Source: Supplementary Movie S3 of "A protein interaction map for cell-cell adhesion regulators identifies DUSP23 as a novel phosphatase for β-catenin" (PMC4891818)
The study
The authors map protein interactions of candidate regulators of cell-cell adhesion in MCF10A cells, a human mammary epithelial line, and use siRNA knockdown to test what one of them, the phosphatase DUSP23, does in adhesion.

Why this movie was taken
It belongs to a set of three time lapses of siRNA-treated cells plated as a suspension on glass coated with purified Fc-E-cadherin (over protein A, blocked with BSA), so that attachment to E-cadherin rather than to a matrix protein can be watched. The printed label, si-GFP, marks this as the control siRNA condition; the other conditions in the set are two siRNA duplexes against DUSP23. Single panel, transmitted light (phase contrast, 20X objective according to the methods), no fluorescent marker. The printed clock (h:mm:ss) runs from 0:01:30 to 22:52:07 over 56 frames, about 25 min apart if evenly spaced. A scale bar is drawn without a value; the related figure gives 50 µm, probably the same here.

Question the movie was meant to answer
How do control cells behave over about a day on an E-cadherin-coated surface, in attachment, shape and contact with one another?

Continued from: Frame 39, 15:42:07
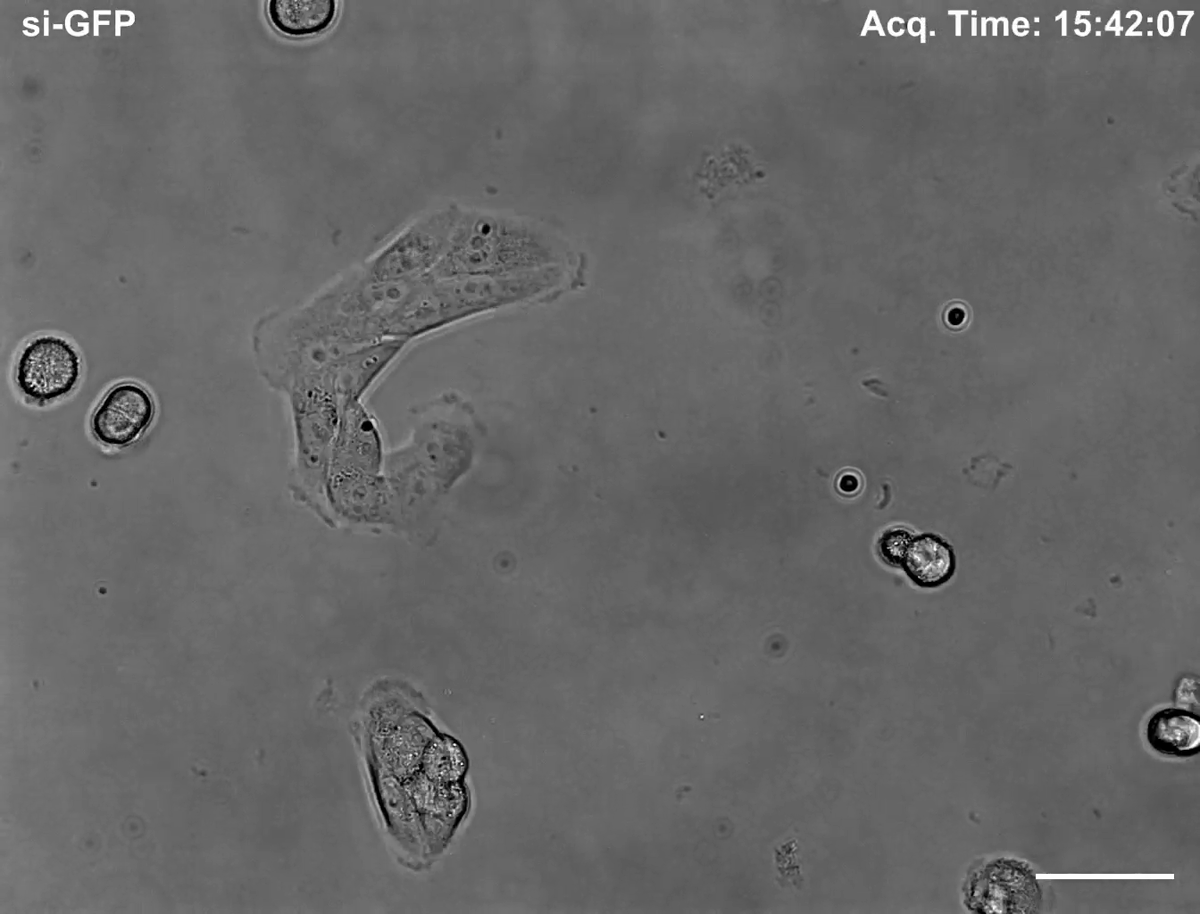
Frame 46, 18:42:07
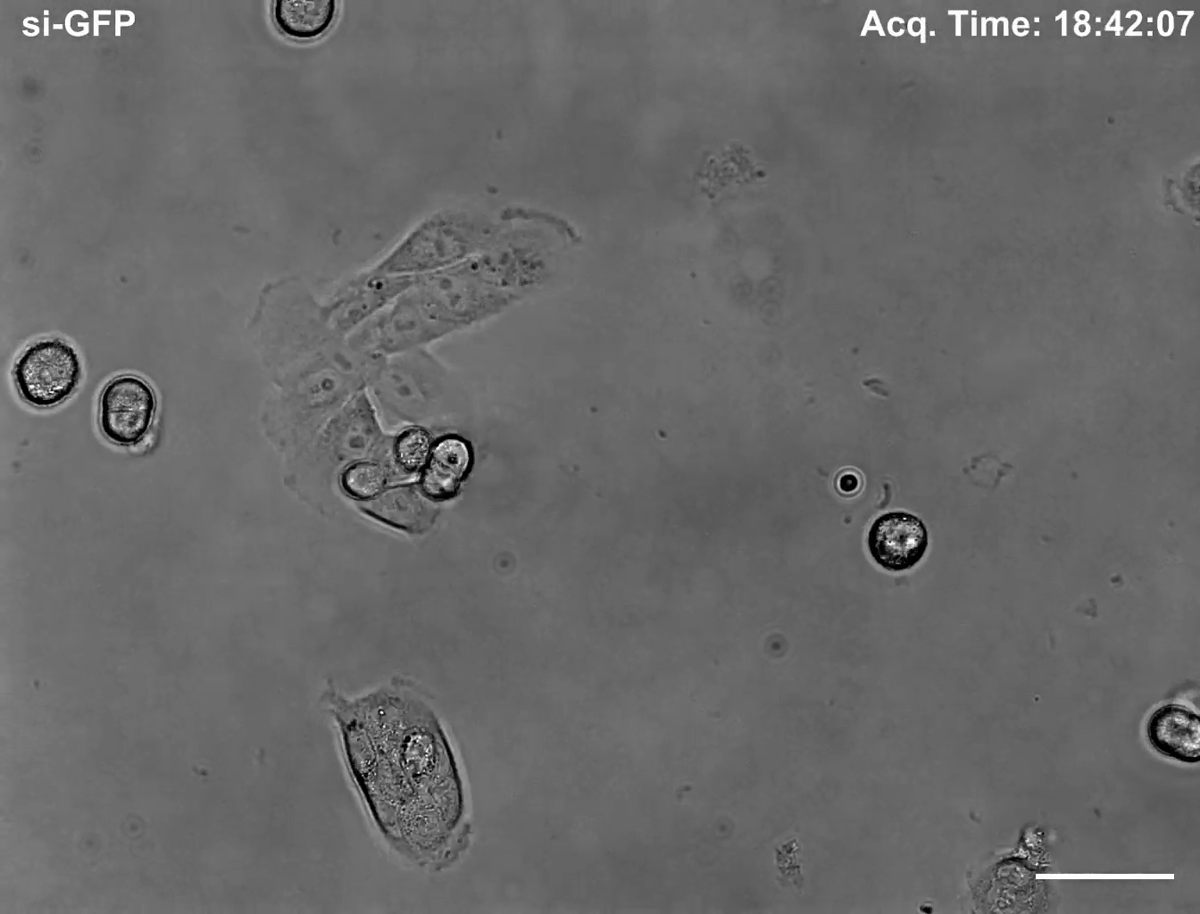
The joined sheet is now a site of repeated cell division, and it holds together while only some of its loosened members return. A cell on its inner edge rounds by 16:12 and two round cells lie there by 16:42, while another rounds in the upper arm. The upper-arm cell's likely daughters appear by 17:02 and have flattened back by 17:52. The inner-edge daughters do not: a dark inclusion seen in their mother stays in one of them, and by 17:22 they form a bright two-lobed body that is still unspread at 18:42. They probably came to lie on top of other cells, out of reach of the substrate. A neighbour at the lower end rounds by 17:52, and by 18:22 four rounded bodies cluster there, with a thin thread that could be a cytokinetic bridge or a retraction fibre. Meanwhile a flattened cell partly fills the concave edge.

The lower cluster reabsorbs its bulging cells into a smooth outline with lamellae at both ends, though one granular round cell remains.

The right-hand doublet has shown a single sphere since 16:42, about 21 µm wide, as the undivided cell was, at first with a smaller bright body inside its outline. That weakens my stacking explanation and favours re-fusion after failed cytokinesis, known in unanchored cells [PMC3741384], or a cell-in-cell structure, known in matrix-detached epithelial cells [PMC5505699].

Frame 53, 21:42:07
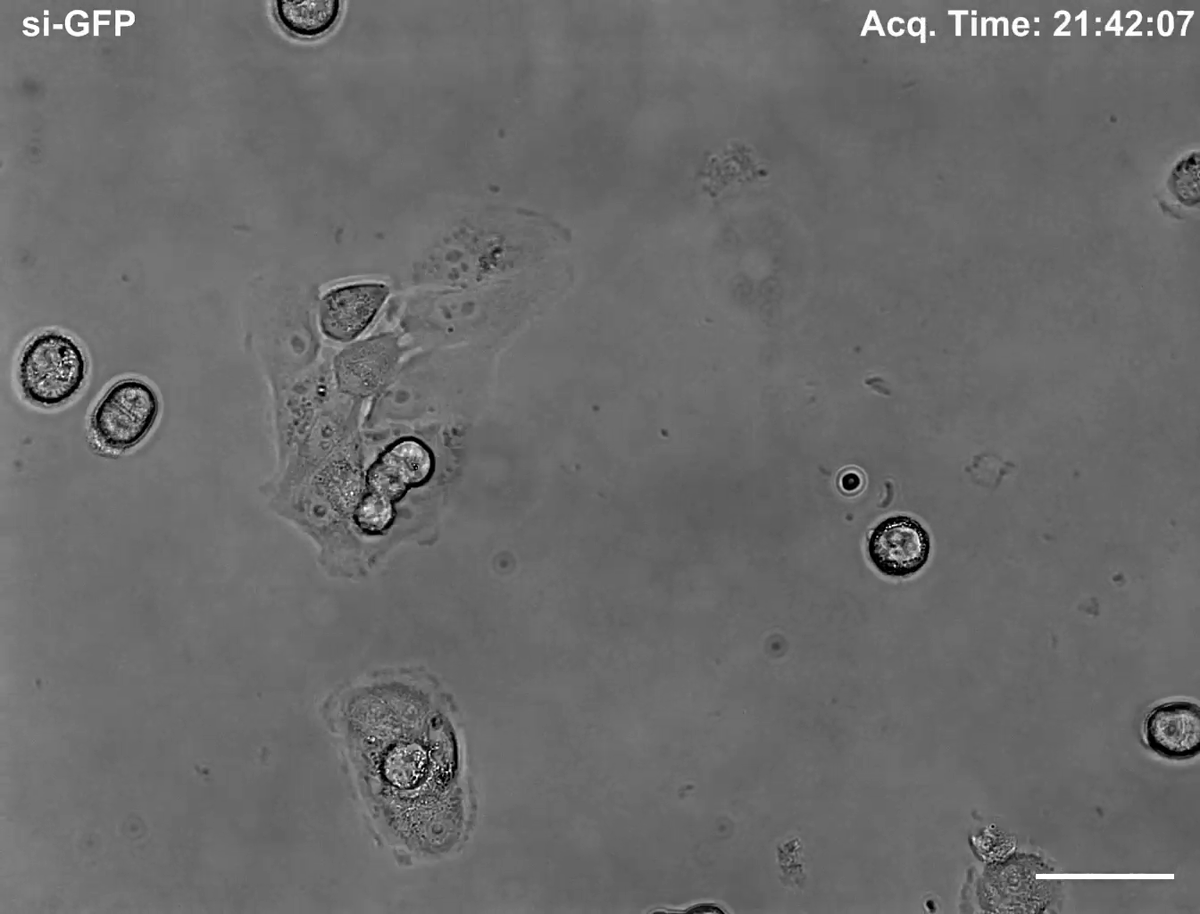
The control sheet is now spreading into its own hollow. By 21:42 its cells have thinned and filled most of the concave side, with lamellae reaching past the rounded bodies, so cell-cell junctions and actin-driven spreading are still working together.

Rounding and re-flattening continue at its lower end. One of the four bodies has flattened by 19:02, while a spread cell contracts at 20:42 and two small round cells appear there by 21:12, probably its daughters. The bright body with the dark inclusion stays unspread throughout, five hours after it appeared as a daughter, so failure to re-spread, perhaps because it sits on other cells, or damage explains it better than recent division. An upper cell has also drawn in by 21:42, perhaps entering mitosis.

The lower cluster widens its lamellae and loses its taut left edge. Its granular round cell blurs into the cluster by 19:32; two rounded bodies stand there at 20:02 and 20:22, and a single one by 21:12. Rounding, overlap or engulfment could explain this, so one unchanged cell cannot be assumed.

The lower left pair turns back and forth without spreading, keeping a shared interface that is mostly straight, though curved at 20:42, which suggests a strong junction above a weak grip on the substrate.

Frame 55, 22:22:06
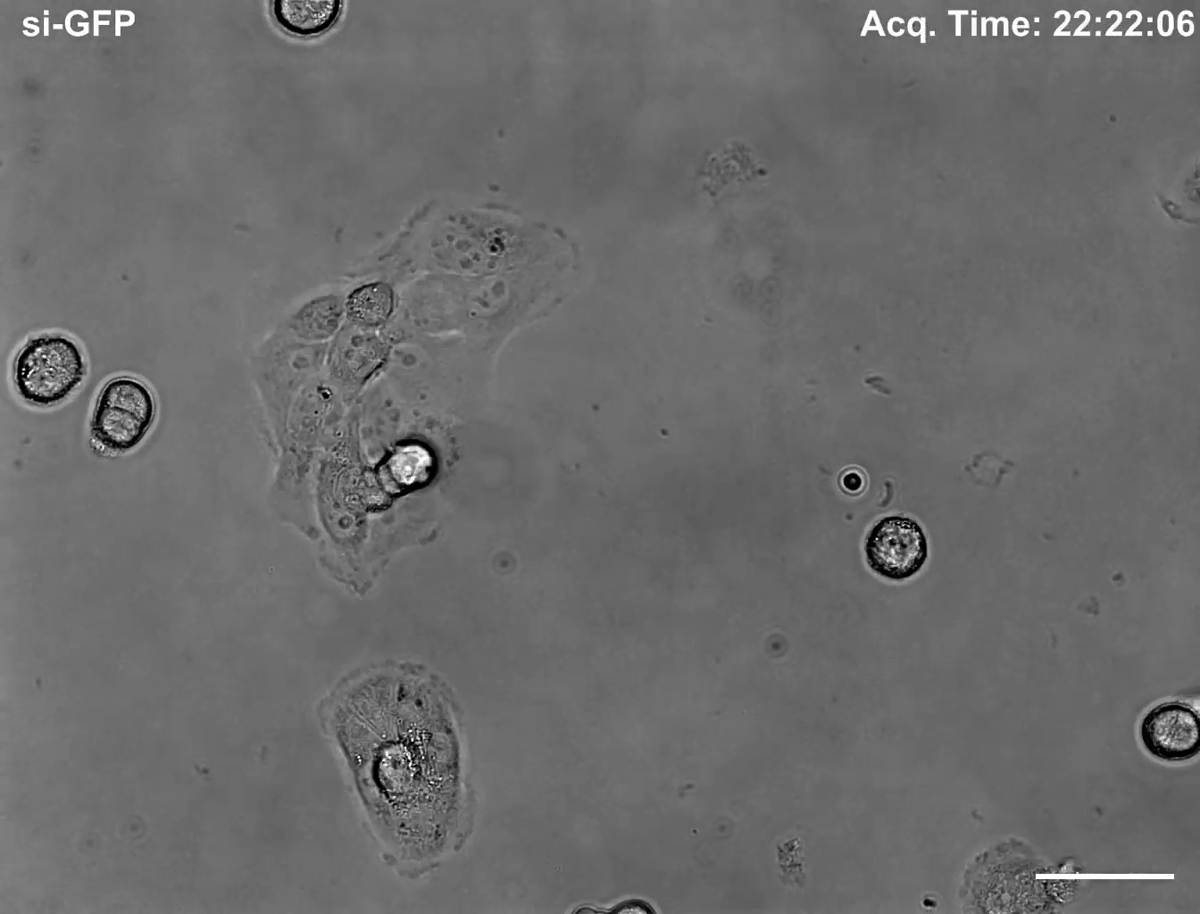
The control sheet completes another division without losing its continuity. The upper cell that had drawn in at 21:42 is two small round cells by 22:02, confirming mitosis. By 22:22 the left one has largely flattened and the other is losing its thick rim, so both are regaining spread contact within about 20 minutes. Neighbours and an already gripped surface probably let daughters rebuild junctions and lamellae this quickly.

At the lower end, the small bodies beside the persistent bright cell sink into the sheet, as expected if they are daughters re-spreading. The bright cell remains round and refractile, still fitting poor access to the substrate or damage.

The lower cluster's dark-edged right-hand cell flattens too, while fine straight lines fan through its upper part, perhaps actin bundles or membrane folds under tension. Its granular round cell persists.

The lower left pair stays unspread, but its interface now curves, possibly from unequal cortical tension or a change in viewing angle.

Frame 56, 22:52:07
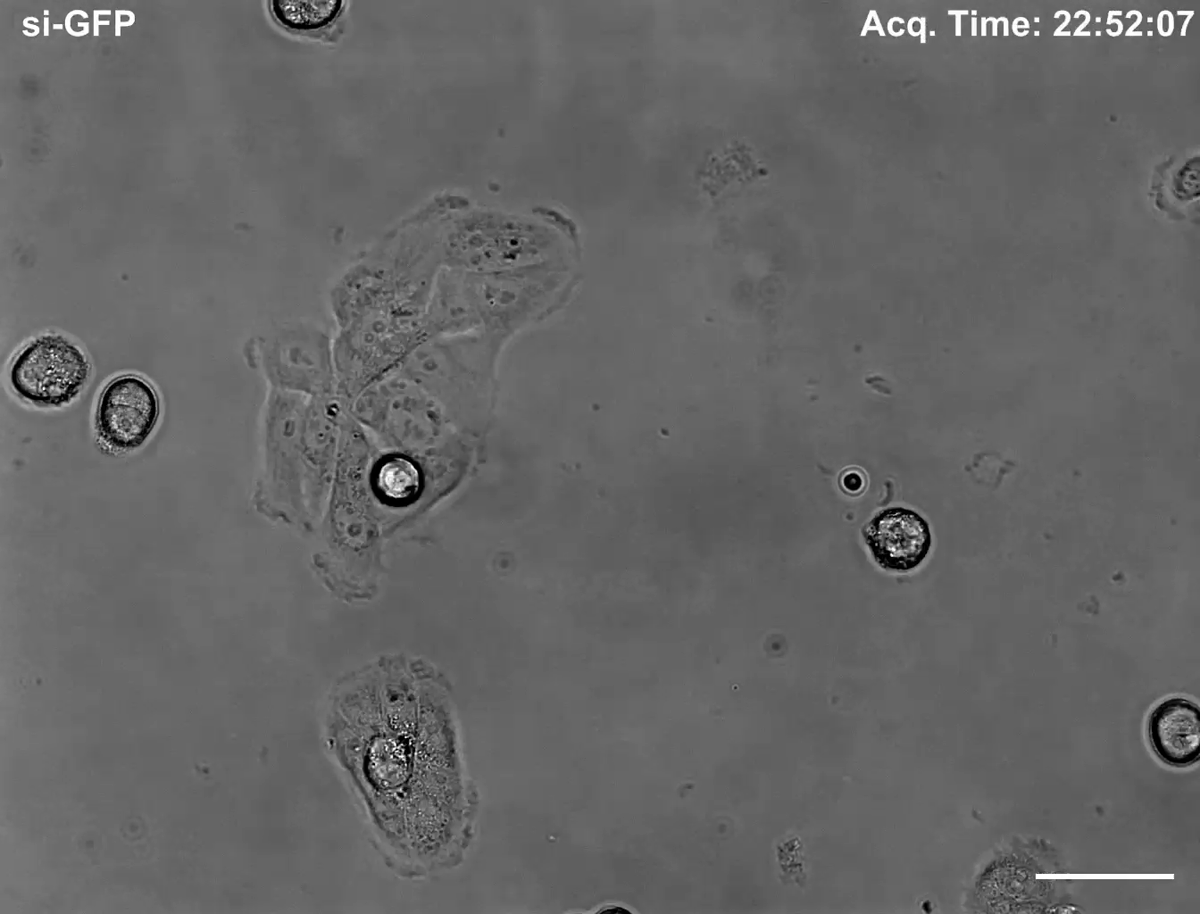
The control sheet ends the movie continuous and almost fully re-spread. Both daughters of the upper division have now flattened, within about 50 minutes of appearing, and the small bodies at the lower end have sunk in too, leaving the bright cell as an isolated sphere. It has shifted slightly while spread cells extend around it, so it probably sits on top without substrate access, though damage remains possible. Cell borders now run as sharp, straight lines, and the left margin has drawn straight between ruffled corners, as expected if junctions are under actomyosin tension while lamellae still grip.

The lower cluster also shows long, straight borders; some of the fan lines I called actin bundles or folds may have been cell edges. Its round cell persists.

The left pair stays unspread with a curved interface. Its single neighbour and the right-hand single cell have roughened margins, but neither has spread. After nearly 23 hours, control cells can therefore form cohesive, dividing sheets here, but E-cadherin coating alone does not make every cell spread.

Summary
MCF10A cells can bind E-cadherin on the glass or on each other; cadherin tails couple those bonds to actin, and spreading requires protrusion and grip to overcome cortical tension. At 0:01:30 the control cells are round, and some singles still drift at 0:22. Most remaining singles hold position better by 1:12, but without lamellipodia. Clustered cells flatten first, between about 2:22 and 3:22, while contacts widen and groups compact; one central single cell flattens slowly on its own, from about 17 to 21 µm between 2:52 and 9:32. A burst of divisions falls between 4:02 and 5:02. Progeny build a flat island by 6:12, and the central cell divides at about 11:12 into a pair that is flat by 11:42. Island and pair touch by 14:32 and form one curved sheet by 15:42, which fills most of its hollow by 21:42. Mitotic cells repeatedly round; daughters in the upper sheet re-flatten within about 50 minutes, but the pair born near 16:42 stays raised and round for hours. At 22:52 the sheet is continuous and the lower cluster broad, yet several cells outside them stay round. Cadherin junctions, actin protrusion and contractility probably drive this, but none is labelled.

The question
The movie answers this partly. It clearly describes shape and contact: round cells (0:01:30), spreading mainly in groups (4:02), joined spread daughters (12:52), a sheet through repeated divisions (18:42), and a continuous sheet beside still-round cells (22:52). Control cells therefore form lasting, remodelling contacts, but respond unevenly to the surface. Attachment is less clear, because staying in place could reflect cadherin bonds, gentler flow or other adhesion. Late spreading could also use matrix the cells deposited. The two DUSP23 fields show no comparable sheet at the end, though some cells spread with the first duplex; they start with different cell groupings, and one field per condition with few, partly related cells gives no rates and cannot settle DUSP23's role.

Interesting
1. Company favours spreading but is neither required nor sufficient: clusters flatten early and the central cell flattens alone, while the lower left pair stays round with a broad shared interface. The central cell had spread before mitosis and its daughters re-spread in about half an hour, whereas singles that divided as spheres stayed round. Earlier grip may be what daughters inherit. The pattern is clear, the cause uncertain. Block integrin β1, stain laminin and fibronectin, and compare with Fc-only coating.

2. Some isolated divisions seem to reverse. The upper left cell shows three lobes near 9:02 but one outline by 10:02, and is wider at 22:52; the right-hand doublet becomes one sphere by 16:42, as wide as the cell before division. Weak adhesion may impair cytokinesis, which arrests in unanchored cells [PMC3741384], or one cell may enter another. Round cells also compact into single bodies with the second DUSP23 duplex, so this is not special to the control. I am moderately sure of the merging, unsure of the mechanism. Image histone and membrane reporters in three dimensions.

3. Round cells remain in both groups at 22:52. The bright one on the sheet traces by its inclusion at least to 21:42 from a division near 16:42, so it has failed to re-spread for hours, perhaps lying on top of other cells or damaged. In the lower cluster, rounded bodies come and go, and engulfment is possible. Confidence is low; use confocal membrane imaging with viability and caspase reporters.

